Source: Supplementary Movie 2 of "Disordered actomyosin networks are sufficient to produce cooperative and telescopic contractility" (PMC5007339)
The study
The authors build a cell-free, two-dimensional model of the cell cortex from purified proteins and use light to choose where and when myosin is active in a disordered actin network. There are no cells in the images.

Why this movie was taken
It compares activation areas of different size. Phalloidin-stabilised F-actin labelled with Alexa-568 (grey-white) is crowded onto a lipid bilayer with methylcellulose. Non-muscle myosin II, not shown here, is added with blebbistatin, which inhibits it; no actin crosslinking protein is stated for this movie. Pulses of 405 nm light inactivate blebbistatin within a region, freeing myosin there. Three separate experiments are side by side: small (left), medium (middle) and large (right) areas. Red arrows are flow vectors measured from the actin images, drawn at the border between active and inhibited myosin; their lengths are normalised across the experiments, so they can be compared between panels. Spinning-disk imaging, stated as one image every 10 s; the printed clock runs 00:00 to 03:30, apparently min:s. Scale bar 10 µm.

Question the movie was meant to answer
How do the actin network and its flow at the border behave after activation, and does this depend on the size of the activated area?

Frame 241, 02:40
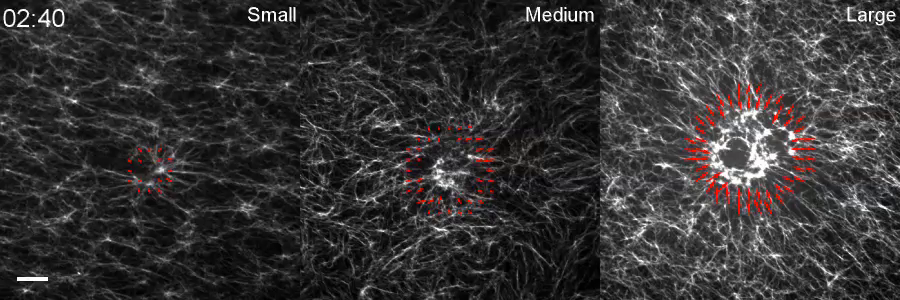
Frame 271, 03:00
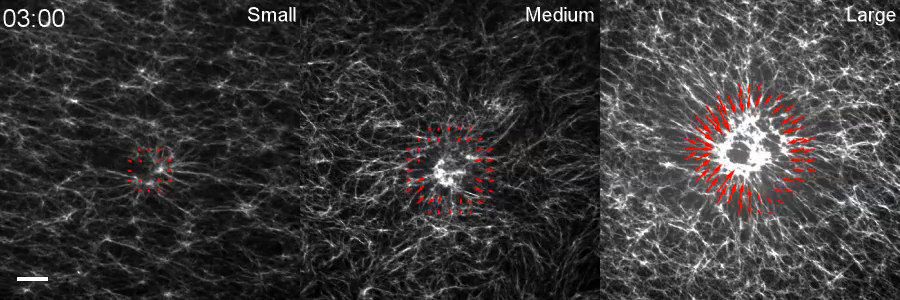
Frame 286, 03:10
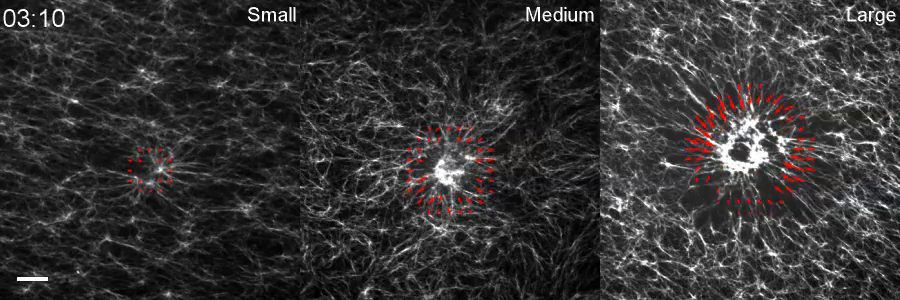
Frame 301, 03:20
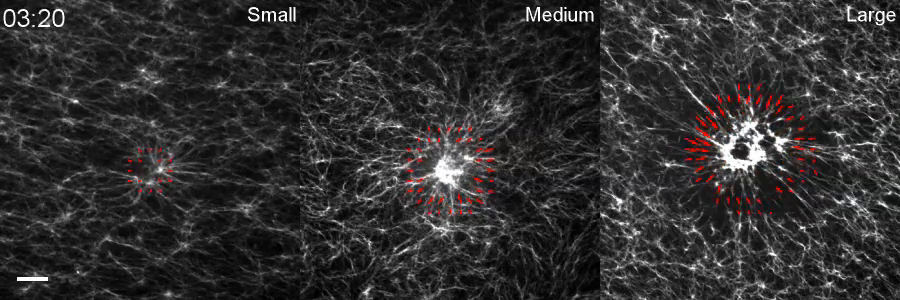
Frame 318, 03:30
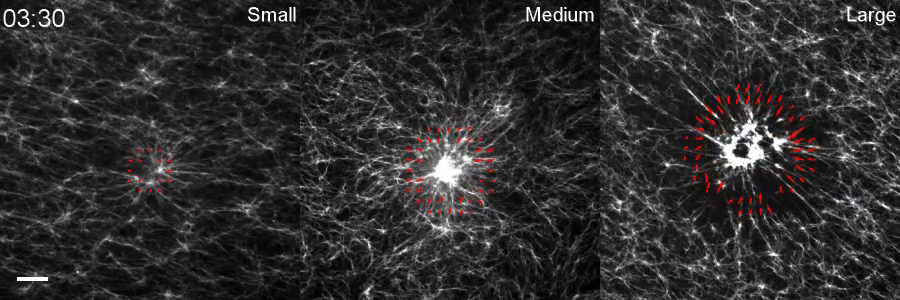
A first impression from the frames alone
The core keeps compacting while its pull on the surroundings collapses and moves between sectors. Seen: from 03:00 the lower-right vectors shrink, by 03:10 the lower and lower-left ones, by 03:20 the right side, and by 03:30 the left, while the right-hand vectors lengthen again. The core narrows throughout and an actin-poor zone opens around it. Inference: active myosin still contracts the actin it holds, but the links carrying force outward slip, slacken or break and the survivors take up load in turn. Border flow would then measure coupling as well as motor activity. Short vectors could partly reflect having little actin left to track.

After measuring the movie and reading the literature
Contracting core loses grip on surrounding network
In one experiment with a purified actin film, the network around a light-activated patch of myosin stopped being pulled in, one side after another, while the patch itself went on shrinking at about three quarters of its peak rate.

This rests on one experiment: the only Large disc shown. Small and Medium do not do it by 03:30, and Movie 1 does so only weakly. Force, and the fate of individual links, were not measured.

In this cell-free cortex, light frees myosin in a disc; the actin there condenses and drags in the network outside. The first reader saw the border arrows shrink late, one side after another, while the core went on narrowing. That is correct. Arrow pixels halve between 180 and 210 s, first at lower right, then bottom and lower left, then right, then left.

Arrows can shorten because the gap holds little to track. I therefore tracked the textured network just outside them. Inward motion fell from 1.27 to 0.32 pixels per 10 s. The mean fell in 8 of 8 sectors, clearly so in 7. It was indistinguishable from zero in the south and south-west, and continued more slowly in the north-west. Imposing a haze drop or blur on the images did not imitate this.

The core kept shrinking in 8 of 8 sectors, including those facing stopped network. It did not carry on unchanged: its rate fell from 12.9% per 10 s at its peak to 9.7%, lower than peak in all eight sectors. Sectors that lost most outer flow also slowed most from peak (rank correlation 0.74, eight sectors; no relation when the 140-180 s average is the baseline). So outside flow fell about fourfold while the core slowed by a quarter.

The best reading is a loss of mechanical grip, sector by sector. Myosin is the only connector, and the authors say loosely linked actin separates between active and inhibited regions. In their simulation, high-force radial strands vanish as a gap opens. Supplementary Fig. 6 shows a more extreme event: haze, disappearance of the core and recoil. Partial lift-off could contribute; there is no depth information. Natural completion of contraction explains some of the slowing, but not its abrupt, one-sided timing.

Two inferences fail or stay open. Survivors taking up load is unsupported: right-hand arrows lengthen at 210 s but outer flow there does not rise. Slipping and breaking cannot be told apart; my strand test was inconclusive.

The paper plots peak border velocity, so its size comparison is not undermined. It reports waning flow, separation and recoil, but I found no sector sequence. Work on similar light-activated gels already makes intact active-passive connections a prerequisite. This is a new example of a known kind.

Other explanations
1. Correlation failure in the empty gap (sole cause 0.05; contributor at the border 0.5). For: fine texture in the SW border falls, SD 31 to 12; some late W/SW arrows are tangential. Against: textured network beyond the arrows also stops.
2. Completion of contraction or smooth viscoelastic slow-down, as in the authors' model (0.15, raised). For: core slows about 25% from peak with outer flow; Supplementary Fig. 5A and Fig. 3a show decline and plateau. Against: outer drop is fourfold, takes 10-20 s and is sectoral; the core has not reached a plateau.
3. Core lifts or thickens out of plane and partly comes away (0.3; can coexist with the main explanation). For: haze peaks and drops as flow collapses; Supplementary Fig. 6 shows haze, then loss of the core with recoil; Supplementary Fig. 10B shows a diffuse actin core at 470 s. Against: the core stays in view and compacts; no z data.
4. Gain, exposure, haze or focus artefact (0.03): imposed haze and blur did not reduce tracked flow.
5. Drift (below 0.02): at most about 0.2 px.

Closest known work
PMC5007339 (source, opened): nearest. Same system, with separation (Note 4, Movie 3) and whole-core loss with recoil (Supp. Fig. 6). Left as new: sector-by-sector, partial loss of outer flow while the core still compacts.
PMC5067607 (opened): light-activated actomyosin gels; intact connections between active and passive structures are a prerequisite for predictable shape change, and ruptures redefine boundaries when capping protein shortens filaments. Differs: ruptures are within the activated pattern of a deliberately weakened network.
PMC3388086 (opened): low connectivity leaves newly formed actin disconnected from the contracted mass. Differs: bulk, crosslinked, uniformly active.
PMC7349012 (opened): droplet cortices with directional cluster motion; no matching decoupling in the passages returned.
PMC6018151 and PMC7173961: titles and abstract openings only.

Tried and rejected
My earlier claim that core contraction is nearly unaffected: withdrawn, it slows about 25% from peak in 8 of 8 sectors. Core area by threshold: unsafe because of haze and saturation. Tracking under the arrows at r 60 px: mostly masked and scattered, used only for E. Recoil at r 84-112 px: negative medians too small to claim. Load takeover on the right: not followed by outer flow. Strand persistence by angular peaks: inconclusive. Gain, haze, blur, drift as causes: rejected.

